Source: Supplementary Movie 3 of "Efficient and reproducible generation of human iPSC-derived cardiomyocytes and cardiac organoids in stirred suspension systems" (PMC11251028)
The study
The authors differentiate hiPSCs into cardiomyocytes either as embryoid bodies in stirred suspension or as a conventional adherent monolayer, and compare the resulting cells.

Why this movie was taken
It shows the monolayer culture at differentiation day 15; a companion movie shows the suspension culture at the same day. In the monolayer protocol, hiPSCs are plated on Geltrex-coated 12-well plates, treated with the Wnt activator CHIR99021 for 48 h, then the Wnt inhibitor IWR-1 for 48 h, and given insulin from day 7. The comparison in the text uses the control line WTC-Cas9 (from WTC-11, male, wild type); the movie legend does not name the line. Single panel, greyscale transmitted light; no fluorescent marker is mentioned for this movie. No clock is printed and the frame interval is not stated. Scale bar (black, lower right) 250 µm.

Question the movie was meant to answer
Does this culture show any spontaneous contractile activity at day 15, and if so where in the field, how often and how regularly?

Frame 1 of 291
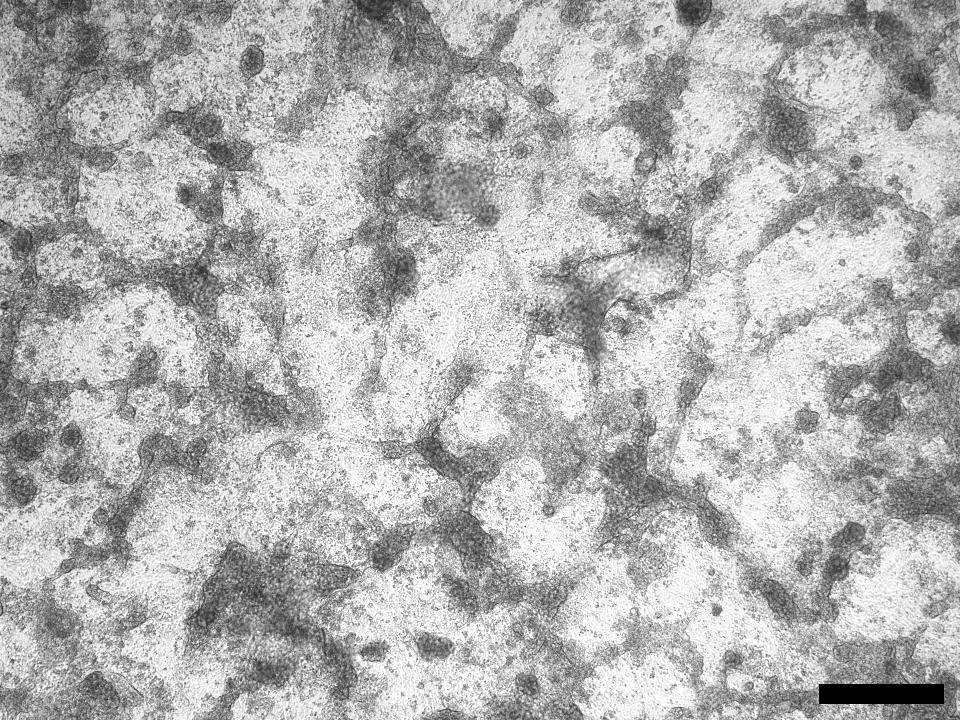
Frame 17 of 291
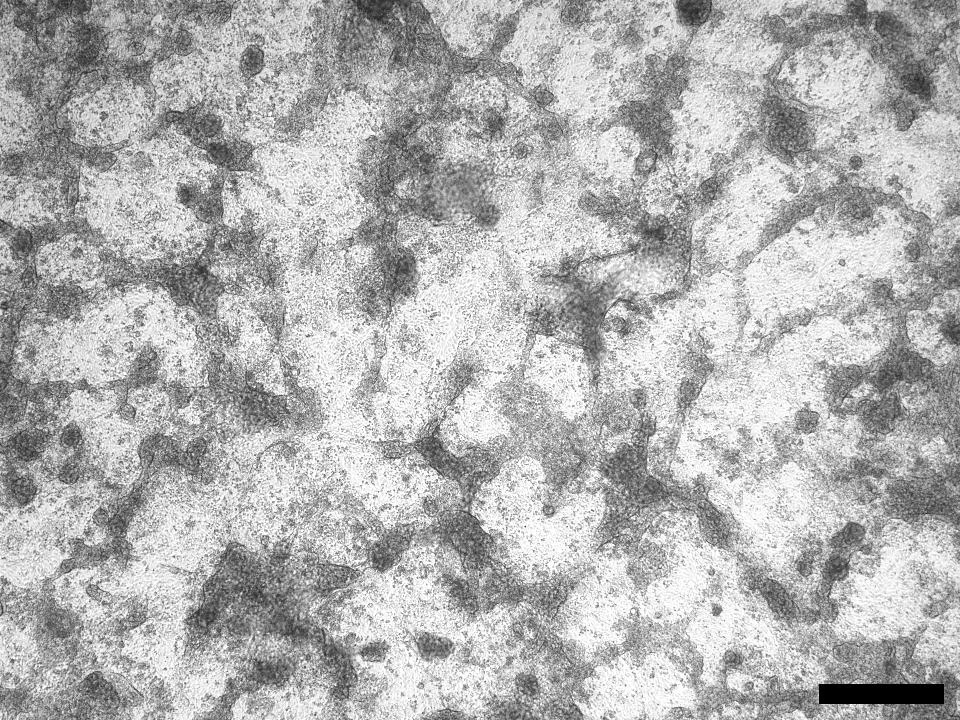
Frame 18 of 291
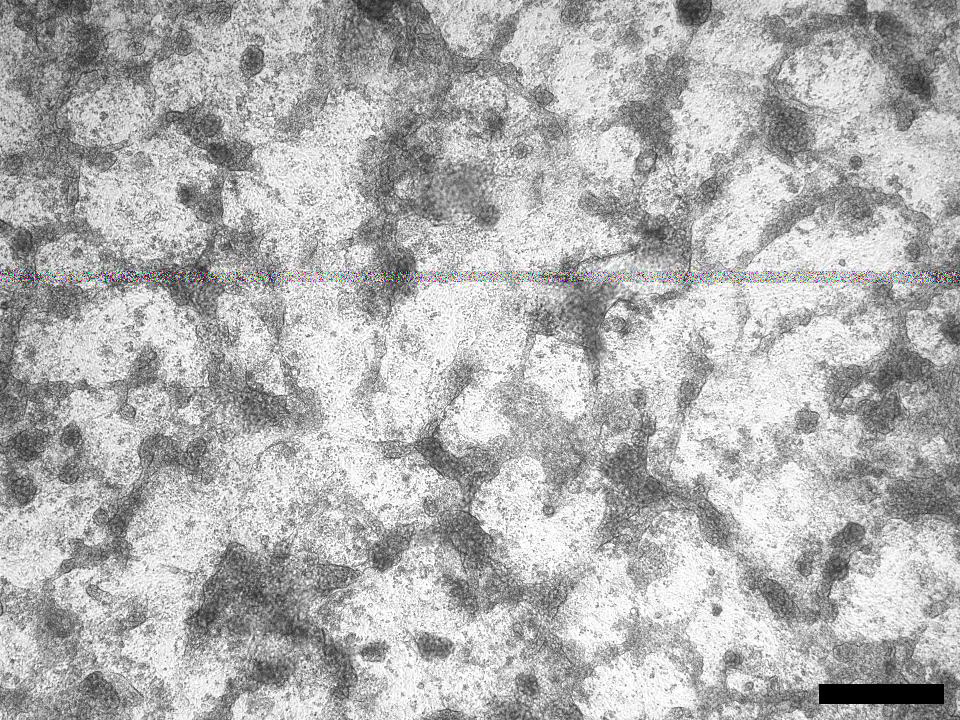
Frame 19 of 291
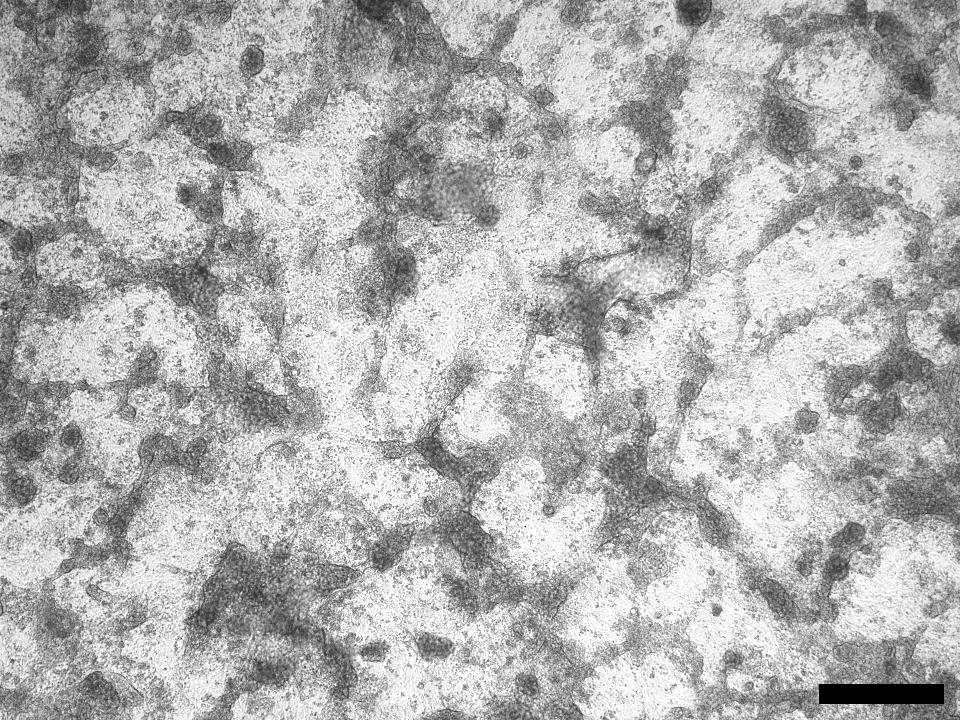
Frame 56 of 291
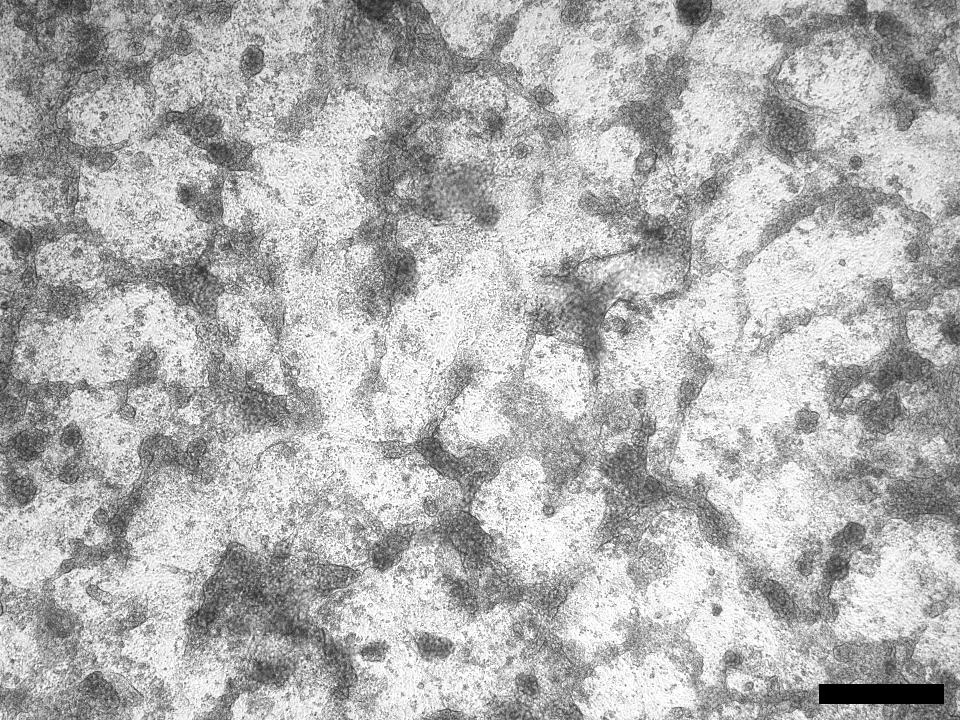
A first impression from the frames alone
The irregular central rhythm may be a regular pacemaker leaving through a 3:2 Wenckebach-type exit block. The notes leave the central group's pauses of about 41 frames unexplained because they are shorter than two ordinary intervals. The regular site nearby offers an explanation. The far end of the curved cord peaks near 17, 62, 130 and 175, so I extrapolate its other peaks on a grid of about 22.5 frames. On that grid, each strand-led central beat (strand near 7, 47, 72.5, 161, 185.5, 229, 254.5) starts about 8 to 13 frames after a far-end peak. The lag appears to be short, then longer, then the beat drops: about 7.5, 10.5, drop; 9, 11, drop; 9.5, 12.5, drop. Progressive delay before a dropped beat is the Wenckebach pattern. In that pattern, conducted intervals exceed the source interval (about 25 against 22.5) and the pause is shorter than two source intervals (40 to 43 against 45). One short plus one long interval should equal three source intervals, and 161 to 229 is 68 frames against 67.5. Weakly coupled junctions are known to conduct this way. The block is inferred, because only movement is recorded.

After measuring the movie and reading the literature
Two bridges turn a regular heartbeat irregular
In one dish of young human heart muscle cells, a patch on the right contracts like clockwork while its irregular neighbour contracts from two different ends by turns, as if the beat sometimes took a quick bridge, sometimes a slow roundabout one, and sometimes was lost.

Cause is untested here: the movie records movement, there is no pacing or voltage signal, and no second suitable movie. Head-beat locking to the source, taken alone, was not significant (p = 0.065).

The first reader proposed that a regular patch drives the irregular centre through one junction with Wenckebach block: delay grows, then a beat is lost. The source was partly extrapolated. I measured it: 12 of 12 beats, every 22.7 frames with 0.3 frames of scatter.

Central beats do fall at short, then long lags, then one drops. But the two kinds come in by different doors. Four of four long-lag beats start at the upper-right strand and run down; in four of four short-lag beats the bottom edge moves before the branch above it, though the last, at 288, is mixed. Two more beats, at 106 and 130, follow the left group. So the delay did not grow at one junction; the entrance changed, and the curved cord's motion ends short of the centre.

Two bridges may explain this. At the upper one, three of three waves cross when the far side has rested 23-24 frames and three of three fail after 18-20; in failures the near side moves weakly and the far side not at all. At the lower one, 12 source beats gave 4 early answers, 4 late and 4 none. Long rest gave early answers (4 of 4), short rest none (3 of 3), middling rest late answers in 3 of 4. The lags form two clusters (p = 0.016, post hoc). Only two early-late-drop cycles are complete, one across frozen frames.

My inference: a source beat takes the fast bridge; the next finds it resting and comes the slow way, arriving just after the third, which is lost. Fast was followed by slow in three of four cases, yet the full sequence lies inside the movie once. A steady 3:2 rhythm of the centre is not shown.

Against this, the bottom also moves about 9 frames after three of four early lower-bridge beats, so timing alone does not prove passage; only direction separates the cases. The drop at 82.6 is unexplained, and the bottom gap is not visibly bridged. Independent pacemakers remain the main rival, at one in four. Contraction order can also differ from electrical order.

A published AV-node model shows the same fast, slow, blocked order. The source paper uses this movie only for beating rate. This is a plausible new case of a known kind, in one field. Voltage imaging while pacing the right patch, and cutting either bridge, would decide it.

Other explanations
1. First reader's single junction (cord end to strand, growing delay). For: head lags 3.4, 8.1, drop and 3.5, 8.2, drop. Against: the two lag classes come from opposite ends, and the cord's own motion ends at x about 665-675. 0.07.
2. Independent pacemakers at the bottom or left, meeting the right-hand wave. For: the left group leads the 106, 130 and probably 288 beats; bottom gap not visibly bridged; the bottom follows early and late bridge beats at similar intervals; locking of head beats weak. Against: the bottom leads only after late bridge beats (4 of 4 late, 0 of 4 early); bottom intervals of 28-40 frames fit no fixed escape interval. 0.25 as main cause; left group as contributor very likely.
3. Reentry or echo in the loop of head and lifted cord. For: loop-shaped anatomy. Against: strand beats at 68, 181, 250 begin 2.3-2.5 frames after arrival at the upper bridge, 3 of 3. 0.06.
4. Passive pulling or video timing. For: repeats; neighbours move; near-side upper tissue moves at reduced strength in failures, which could be pulling. Against: lower bridge stays still when its neighbour beats in late cycles (-4 to 9 against 39-54). 0.05.

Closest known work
PMC10036810 (opened), nearest: rabbit AV-node dual-pathway model; after a block the first impulse uses the fast pathway (longer refractory period, shorter latency), then conduction moves to the slow pathway, then blocks. Same logic and order; differs in being a model, nodal tissue, 5:4. Left as new: a possible spontaneous instance in an unpatterned hiPSC-CM culture, seen by movement, with one complete sequence.
PMC4452796 (passages opened): neonatal rat monolayers with multiple activation sites and unstable intervals; no ratioed bridge conduction in passages read.
PMC7511828 (opened): hiPSC-CM sheets, contraction order differs from electrical order; a caution.
PMC6773847 (passages opened) and PMC5339708 (opened): no match for Wenckebach.
PMC12905712 (not opened; opening read): clinical sinoatrial Wenckebach, grouped beats.
Established knowledge, not tested here: Wenckebach behaviour at weakly coupled cardiac junctions is long known.

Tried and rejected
Head-phase locking by shuffled intervals: not significant (p 0.065). Single-phase locking of the lower bridge: not significant (0.115). Fixed escape interval at the bottom site: rejected (28-40 frames). Bridge-to-bottom interval as proof of conduction: dropped, since early beats give similar intervals. Transmission along the curved cord into the head: not seen. Looped movie segments: only adjacent repeats. Correlation-based onsets at the upper bridge: too noisy, glitch near 200. Static control boxes gave 8-19 spurious small peaks with my relative threshold, so peak detection alone was not trusted and pattern repeatability was used. Possible longer run at the top group (lags 9.3 to 13.6 then a drop near 209): not pursued, could be a separate slower pacemaker.

